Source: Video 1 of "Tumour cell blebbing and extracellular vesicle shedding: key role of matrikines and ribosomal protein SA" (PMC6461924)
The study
The authors add elastin degradation products (EDPs, fragments of the extracellular matrix protein elastin) to cultured human tumour cells and test what they do to cell shape, the cell surface and release of material from the cell.

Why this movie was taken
It is the untreated control, with no EDPs, for a matching movie of an EDP-treated cell. It shows a human HT-1080 fibrosarcoma cell expressing GFP-Hsp90 (green; the chaperone Hsp90 tagged with GFP), grown on a culture dish or coverslip. Single panel: a 3D view from spinning disk confocal z-stacks (0.5 µm steps, 63x oil objective), apparently rendered in Imaris. The methods give about 22 s between stacks for 20 min, but the printed clock runs from 0 to 1 min 59 s over 120 frames, so true timing is unsure. The printed scale bar reads 50 µm, which looks too small on screen for a cell this size and may be uncalibrated. The short red line and the colour bar marked Time are not explained.

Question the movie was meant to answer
What do the shape, edges and surface of an untreated cell do over time?

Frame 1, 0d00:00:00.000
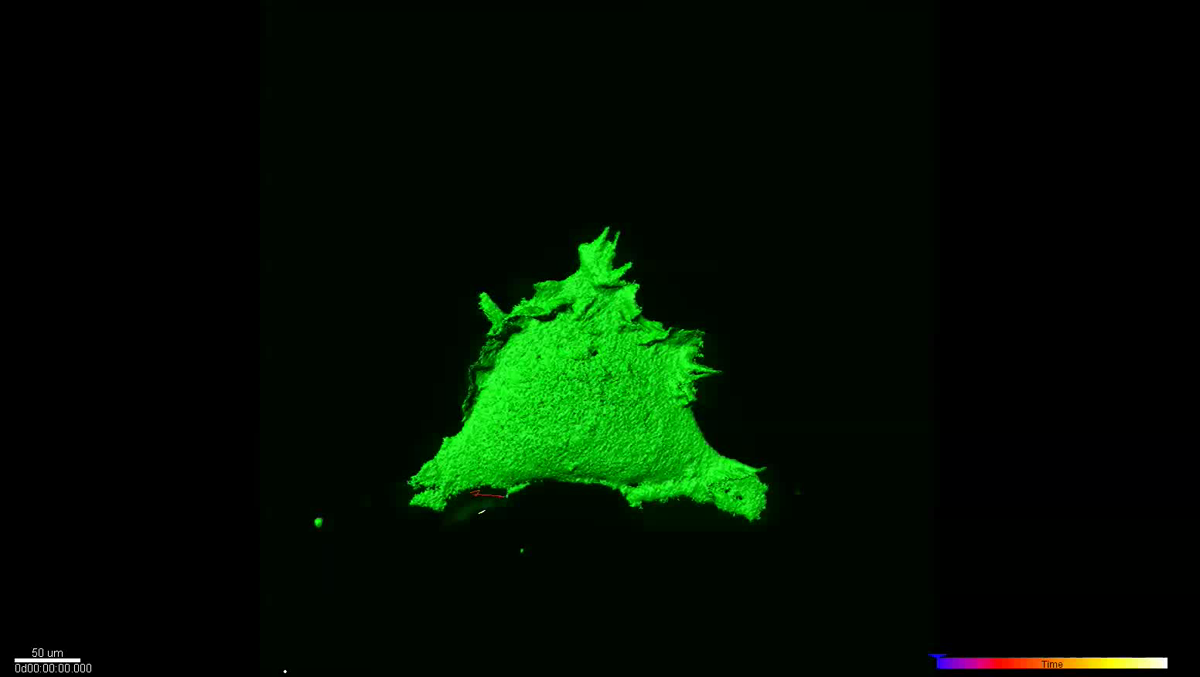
This untreated HT-1080 fibrosarcoma cell is well spread and held at several anchored corners, the baseline against which the EDP-treated cell will be compared. Hsp90 is an abundant, mainly cytosolic chaperone, so GFP-Hsp90 fills the cell and its rendered surface serves as a cast of the cell's shape; it does not report chaperone activity or mark the plasma membrane directly.

In migrating mesenchymal cells generally, branched actin pushes out thin lamellipodia, bundled actin forms spikes, integrin adhesions grip the substrate, and myosin II pulls between them. The architecture here fits that balance. Two broad feet flank a smooth, inward-curving edge, as expected where contractile cortex is stretched between adhesions. The opposite side carries a narrow protrusion, finger-like spikes, and thin sheets with folds that look like lifted ruffles. That side is probably the more protrusive, but one frame cannot show whether it is advancing or retracting.

The cell body is broad and continuous, with no large rounded blebs; its fine pebbling may partly come from the rendering. A few small GFP-positive particles lie away from the cell and could be shed material or remnants left on the substrate. The movie asks how much edge remodelling, surface change and release occurs without EDPs.

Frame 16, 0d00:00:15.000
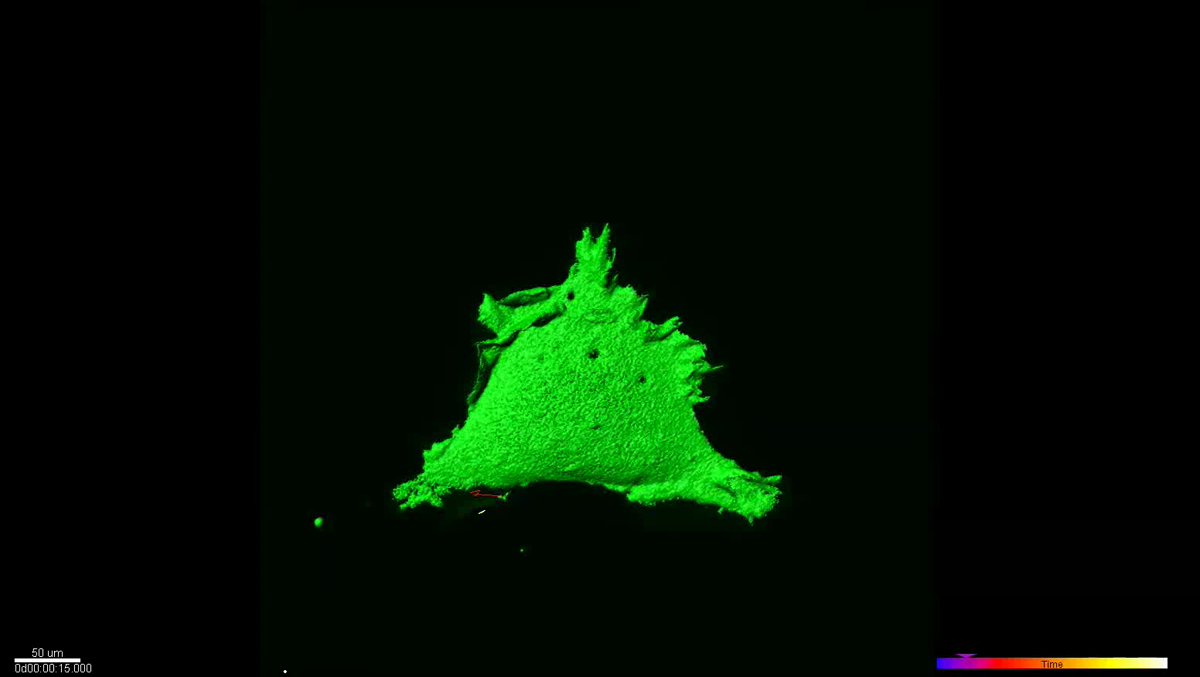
The cell is remodelling its edges while the body stays spread, so protrusion is active without EDPs. Both broad feet creep outward in small steps, and the one nearer the detached particles becomes lacy at its tip, as if extending thin, uneven cytoplasm. The smooth edge between them stays concave, consistent with cortex under tension. Beside the lacy foot, a sliver appears below this edge in only a few separate frames, with faint GFP-Hsp90 haze in its place between them; this is probably one thin sheet hovering at the rendering threshold, not material shed and recaptured. The cell is extending at several corners with no clear front, which weakens my earlier guess that the opposite side is the more protrusive.

On that opposite side, a thin sheet gradually grows into a curved fold bridging the stubby projection and the narrow protrusion, whose tip narrows into paired spikes. Branched actin probably drives the sheet, with bundled actin in the spikes.

A pit in the cell body enlarges and persists, and two more appear, one at the protrusion's base. These could be vacuoles or macropinosomes excluding GFP-Hsp90, or thin spots below the threshold. No blebs form, and the detached particles stay put.

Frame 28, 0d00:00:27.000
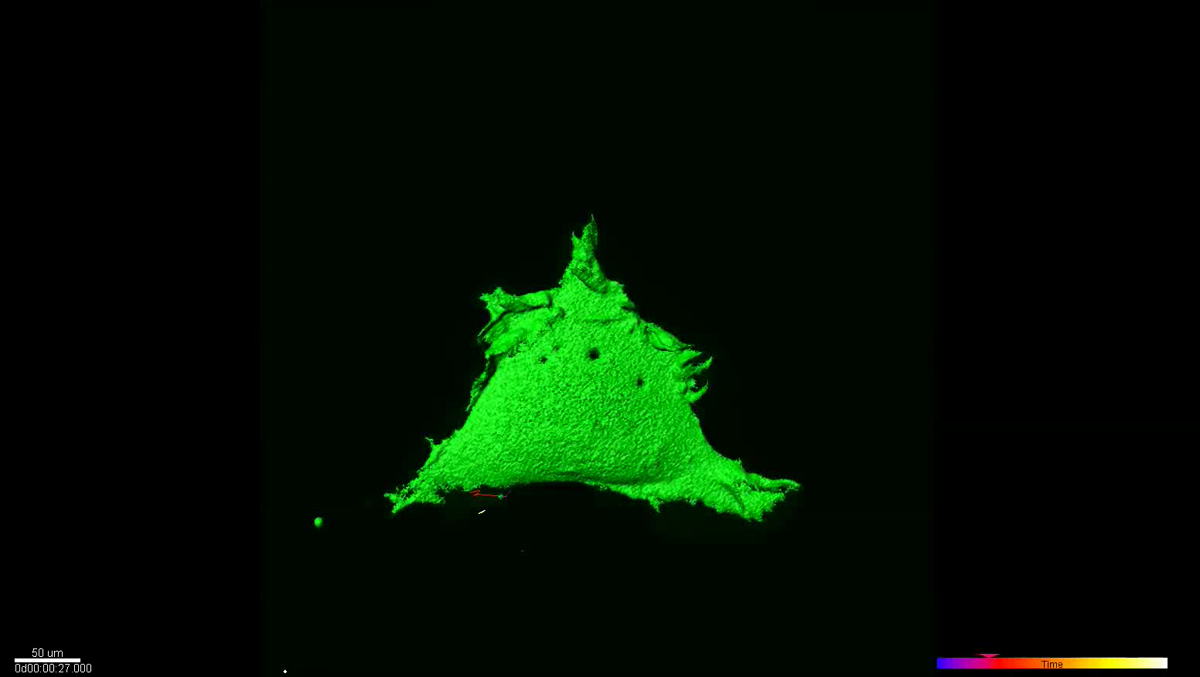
The cell is shifting from simple sheet extension to ruffling and folding, while its body and the taut concave edge hold. Beside the stubby projection, the gap under the curved fold progressively fills until overlapping sheets cover it. Continued branched-actin assembly in poorly attached lamella probably makes the sheets buckle and lift. On the opposite flank, short teeth give way to fewer, longer, curved spikes and a new fold, so this edge is reorganising more than advancing.

The narrow protrusion thins, and one of its paired spikes comes to dominate, probably through unequal actin growth and retraction. The lacy foot becomes slimmer and pointed, while the other extends a thin spike outward.

The pit at the protrusion's base disappears as folding develops there, through closure or covering. Two others stay in place and new small ones appear nearby, which favours local structures over random rendering noise without identifying them. No blebbing or new release is visible.

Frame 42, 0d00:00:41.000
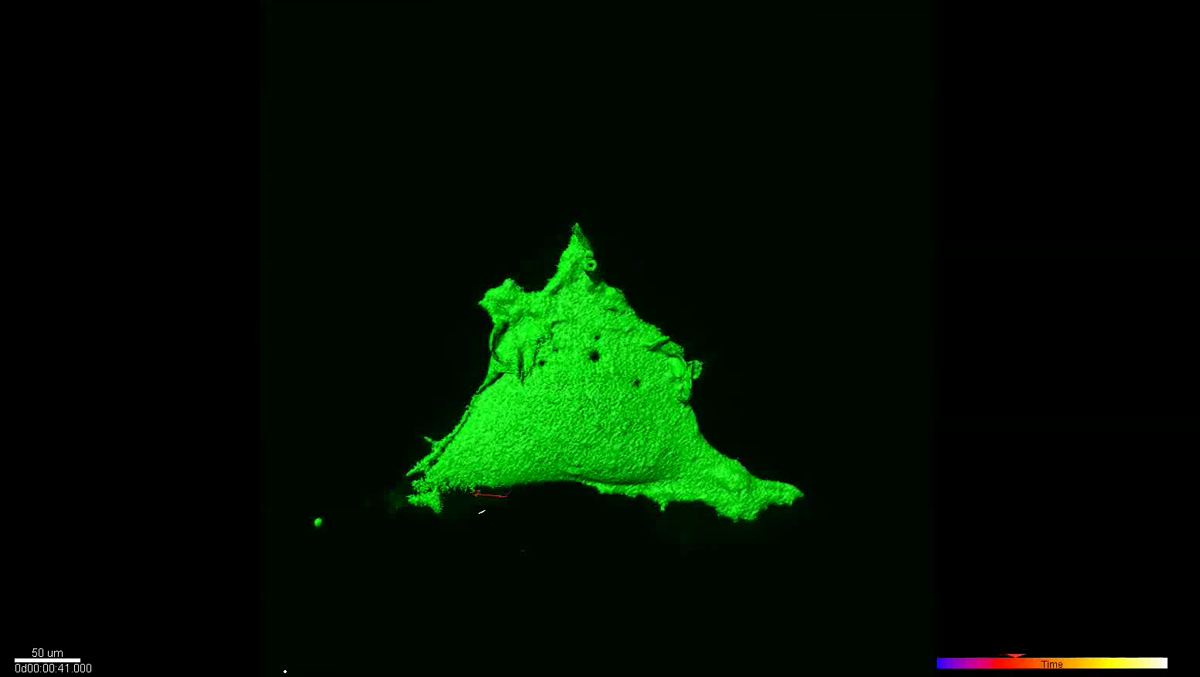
The cell is now folding several of its protrusions back while its corners hold, so untreated edges cycle rather than simply advance. On the flank opposite the stubby projection, the separate curved spikes shorten and merge into rounded lobes and folds. Beside the stubby projection, the overlapping sheets crease deeper toward the cell body, consistent with poorly attached ruffles being swept rearward by actin flow. The narrow protrusion loses its paired spikes and becomes a blunter cone; late on, a small ring-like curl appears at its side, perhaps a rolled ruffle or a macropinocytic cup, though no uptake is seen.

The lacy foot keeps its reach, and ragged strands lift along its flank. Its tip is missing in two separate single frames, the last of them the final frame, but it is back at full length between them and faint GFP-Hsp90 haze remains where it stood. Thin cytoplasm dropping out of the rendered surface fits this better than adhesion failure. The other foot holds and fills in around its spike, and the concave edge stays taut. The central pit persists. No blebs or clear shedding appear.

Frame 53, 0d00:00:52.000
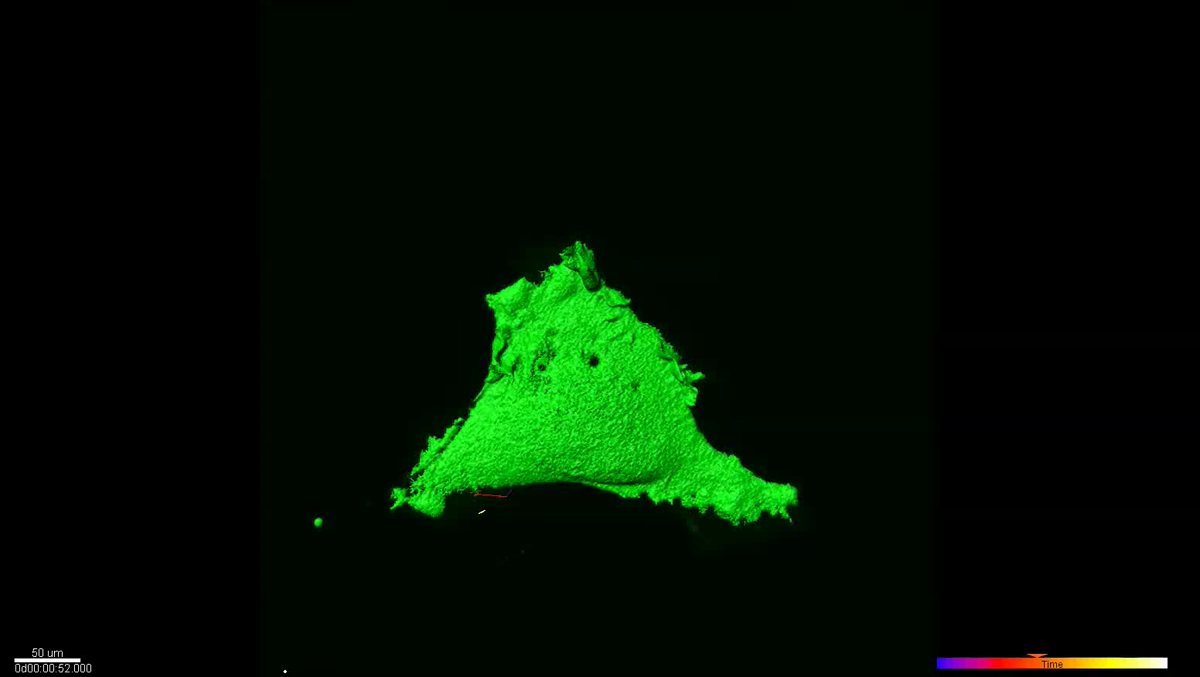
The cell is drawing in its narrow protrusion while both feet keep their hold. The protrusion shortens steadily, and its tip splits into a tuft of upright ridges above a dark pleat where the ring-like curl had been. Slack membrane and cortex probably bunch into ruffles as actin flows rearward. The curl's loss doesn't show that it took up fluid.

The lacy foot's tip is rendered again in the very next frame at its former length, so the corner never let go. Over the interval that tip draws in only slightly, and a narrow neck joins it to the rest of the foot, which thickens. Strands along its flank gather into a ragged margin. The opposite foot loses its pointed tip and grows short teeth along its edge, while the concave edge between the feet stays taut.

Beside the stubby projection, the creases shallow and the gap under the fold narrows late, as if the sheets were settling onto the body. On the other flank, rounded lobes give way to thin folds and spikes. The central pit persists and a pitted patch forms near the creases; no blebbing or sustained release is visible.

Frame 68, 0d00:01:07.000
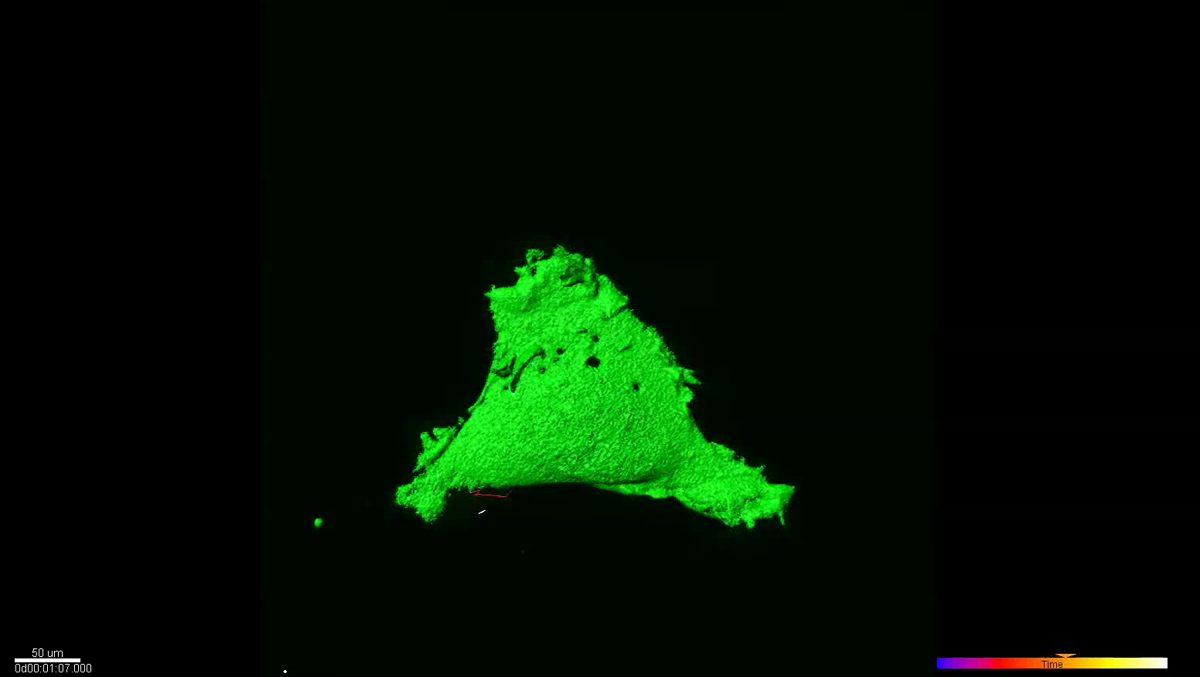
The cell is replacing its narrow protrusion with a broader, blunter front, so untreated protrusions are recycled into new ones while the overall spread shape holds. The tuft at the tip first reduces to one upright spike, which then sinks as the dark pleat beneath it folds over and narrows. The notch toward the stubby projection fills, and small curled lobes appear along the widened tip late on. Branched actin has probably restarted there over a wider edge.

Below the stubby projection, scattered creases resolve into a few deeper curved clefts, and the nearby margin becomes smoother and concave, suggesting tension between anchors. The lacy foot thickens at its tip, and its flank raises new lobes late. From the opposite foot's lower margin a thin strand projects briefly, then lies back against the foot as the short teeth there fill in, so a loose filament or sheet edge is probably taken back rather than shed.

The central pit persists, and neighbours sharpen, including one toward the opposite flank. This favours lasting structures such as vacuoles, though surface thinning remains possible. No blebs or new release are visible.

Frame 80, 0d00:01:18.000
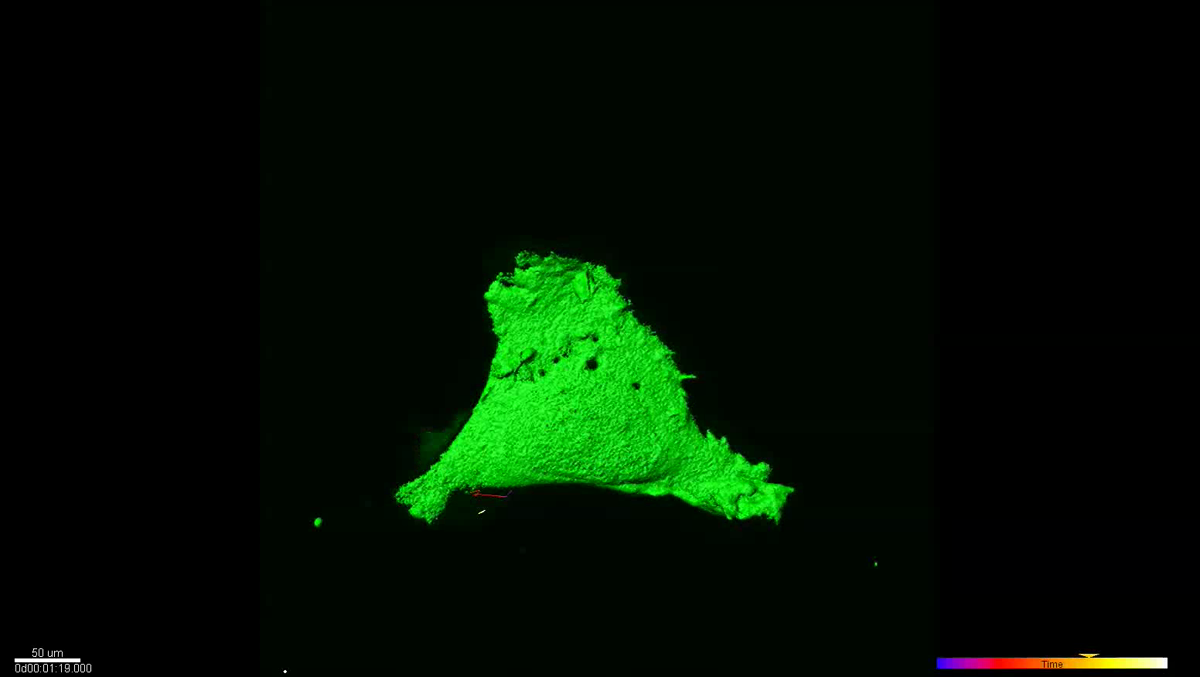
The cell is consolidating its blunt front while the lobes on the lacy foot's flank separate and thin. Those lobes draw apart from the body along a widening dark gap but remain visible until the final frame, when the whole group drops out in a single step. Faint GFP-Hsp90 haze remains where they stood, so a thin sheet has probably fallen out of the rendered surface rather than retracted; the smooth concave edge left there may therefore be only apparent.

At the front, the curled lobes flatten and the notch beside the stubby projection fills, probably as ruffles settle into a broader lamella. A curved pleat on its opposite shoulder opens, then narrows around an upright ridge. The clefts below the stubby projection become shallower.

Both feet keep their reach, though the foot away from the particles roughens with teeth and small hollows. The main pits persist. A tiny distant particle is visible only in the last frame, with no visible origin at the cell, and no blebs form.

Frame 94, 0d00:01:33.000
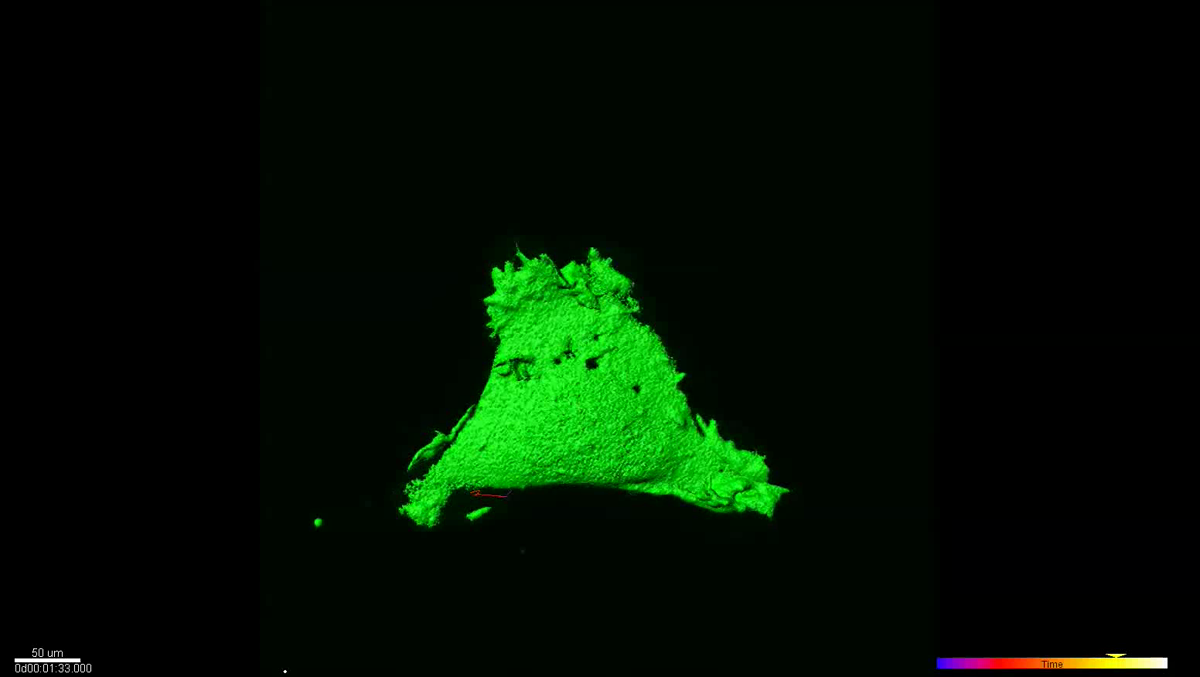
The cell is ruffling its blunt front again, so the settling seen earlier was only a pause. The flattened margin first sends up small points, then breaks into curled lobes and spikes, while the shoulder pleat lengthens late into a cleft dividing the front. Renewed branched-actin assembly in a weakly attached edge could produce this, with little net advance. Toward the opposite foot, short teeth lengthen into fingers as a spike higher on that flank shrinks to a stub.

Beside the lacy foot, the lobes return in one frame, drop out in the next and then stay, before condensing into a narrow strip. That flicker supports a thin sheet crossing the rendering threshold. An elongated fragment becomes visible below the concave edge as the lobes return for good, then grows; a thin sheet flickered in and out at the same place near the start, so the fragment is probably newly resolved rather than freshly shed. The distant particle is gone by the next frame and gives no evidence of release.

The main pits persist, a ragged new one opens beside the central pit and partly closes, and the clefts become branched. The lacy foot frays at its tip, but both feet hold, the concave edge stays taut, and no blebs form.

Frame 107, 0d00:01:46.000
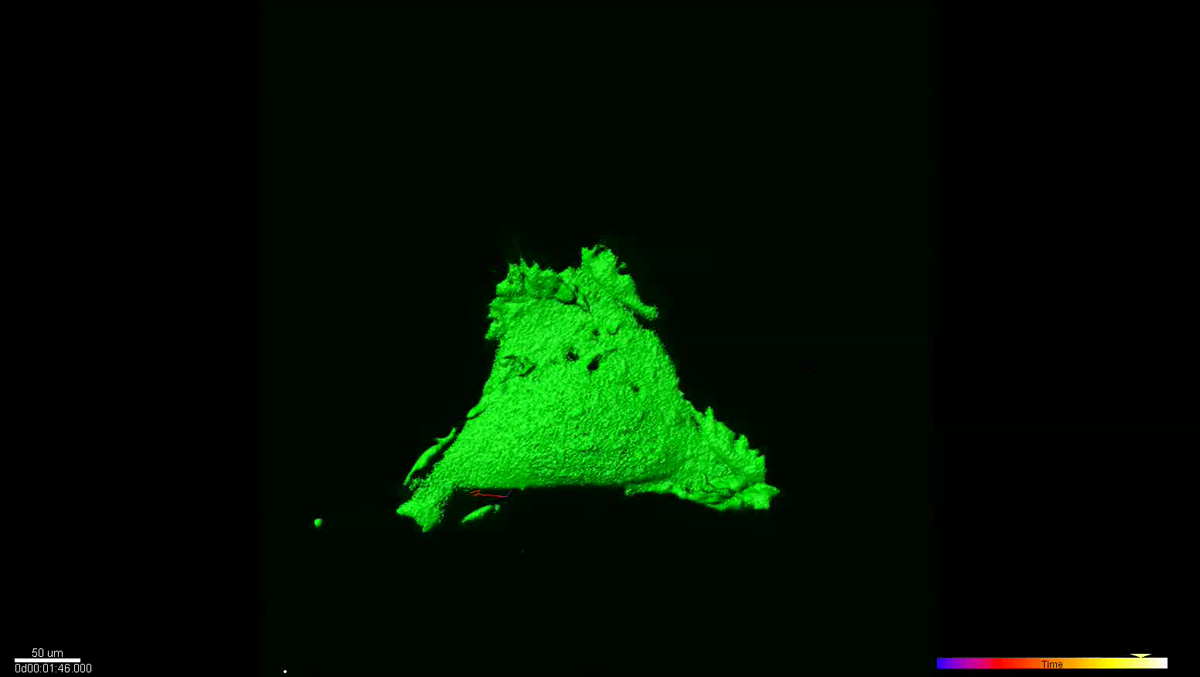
The cell is splitting its ruffling front into two unequal halves, advancing on one side while folding back on the other. The half toward the opposite foot pushes out gradually and grows a finger-like lobe sideways from its shoulder; its thin tip spike is gone by the end. Across the cleft, the curled lobes draw down into a toothed ridge with a trough behind it. Actin assembly probably outpaces rearward flow in the first half, and the reverse in the second.

On the opposite foot's flank, the old stub is lost and the fingers become teeth on a broader sheet, as if lamella is filling between them. The foot's pointed tip shortens slightly late on, while the lacy foot becomes smoother at its tip.

The strip beside the lacy foot thickens, and the fragment below the concave edge lengthens. That fragment may therefore be part of a thin, still-connected sheet rather than inert debris. The central pit elongates as the clefts grow shallower. No blebs or release are visible.

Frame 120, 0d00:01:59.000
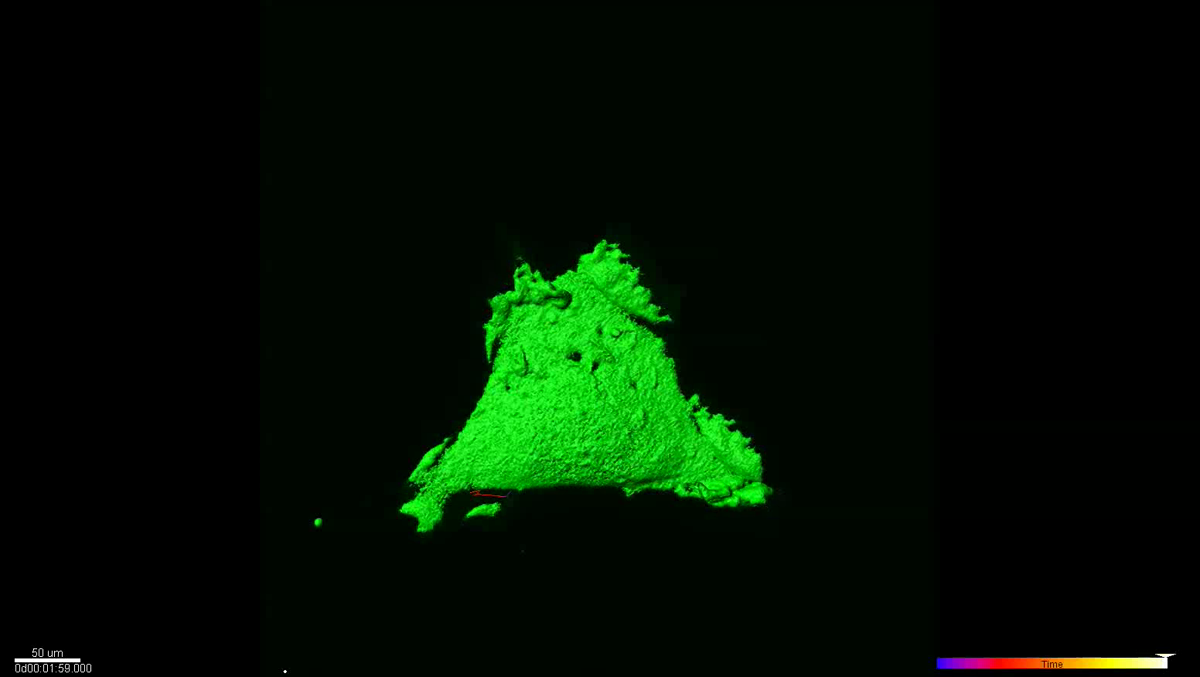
The cell keeps both front behaviours going to the end: one half spreads while the other rolls back. The half toward the opposite foot steadily widens from a lobe into a toothed fan, its sideways finger lengthening as sheet fills in beside it, so branched actin probably now drives a broad lamella there. Across the cleft, the ridge rolls over its trough into a thick fold with a hollow at its inner end, perhaps a closing ruffle, though no uptake is seen. The stubby projection's margin draws out late into a thin blade along the flank.

The opposite foot's tip shortens gradually, while new fingers rise higher on its flank. The strip beside the lacy foot broadens toward the body, and the fragment below the concave edge shortens and thickens, again arguing against inert debris.

The clefts reduce to a slit; the central pit narrows as its neighbour rounds up. Without EDPs, this cell constantly remodels its edges yet keeps its anchored shape, with no blebbing or clear release.

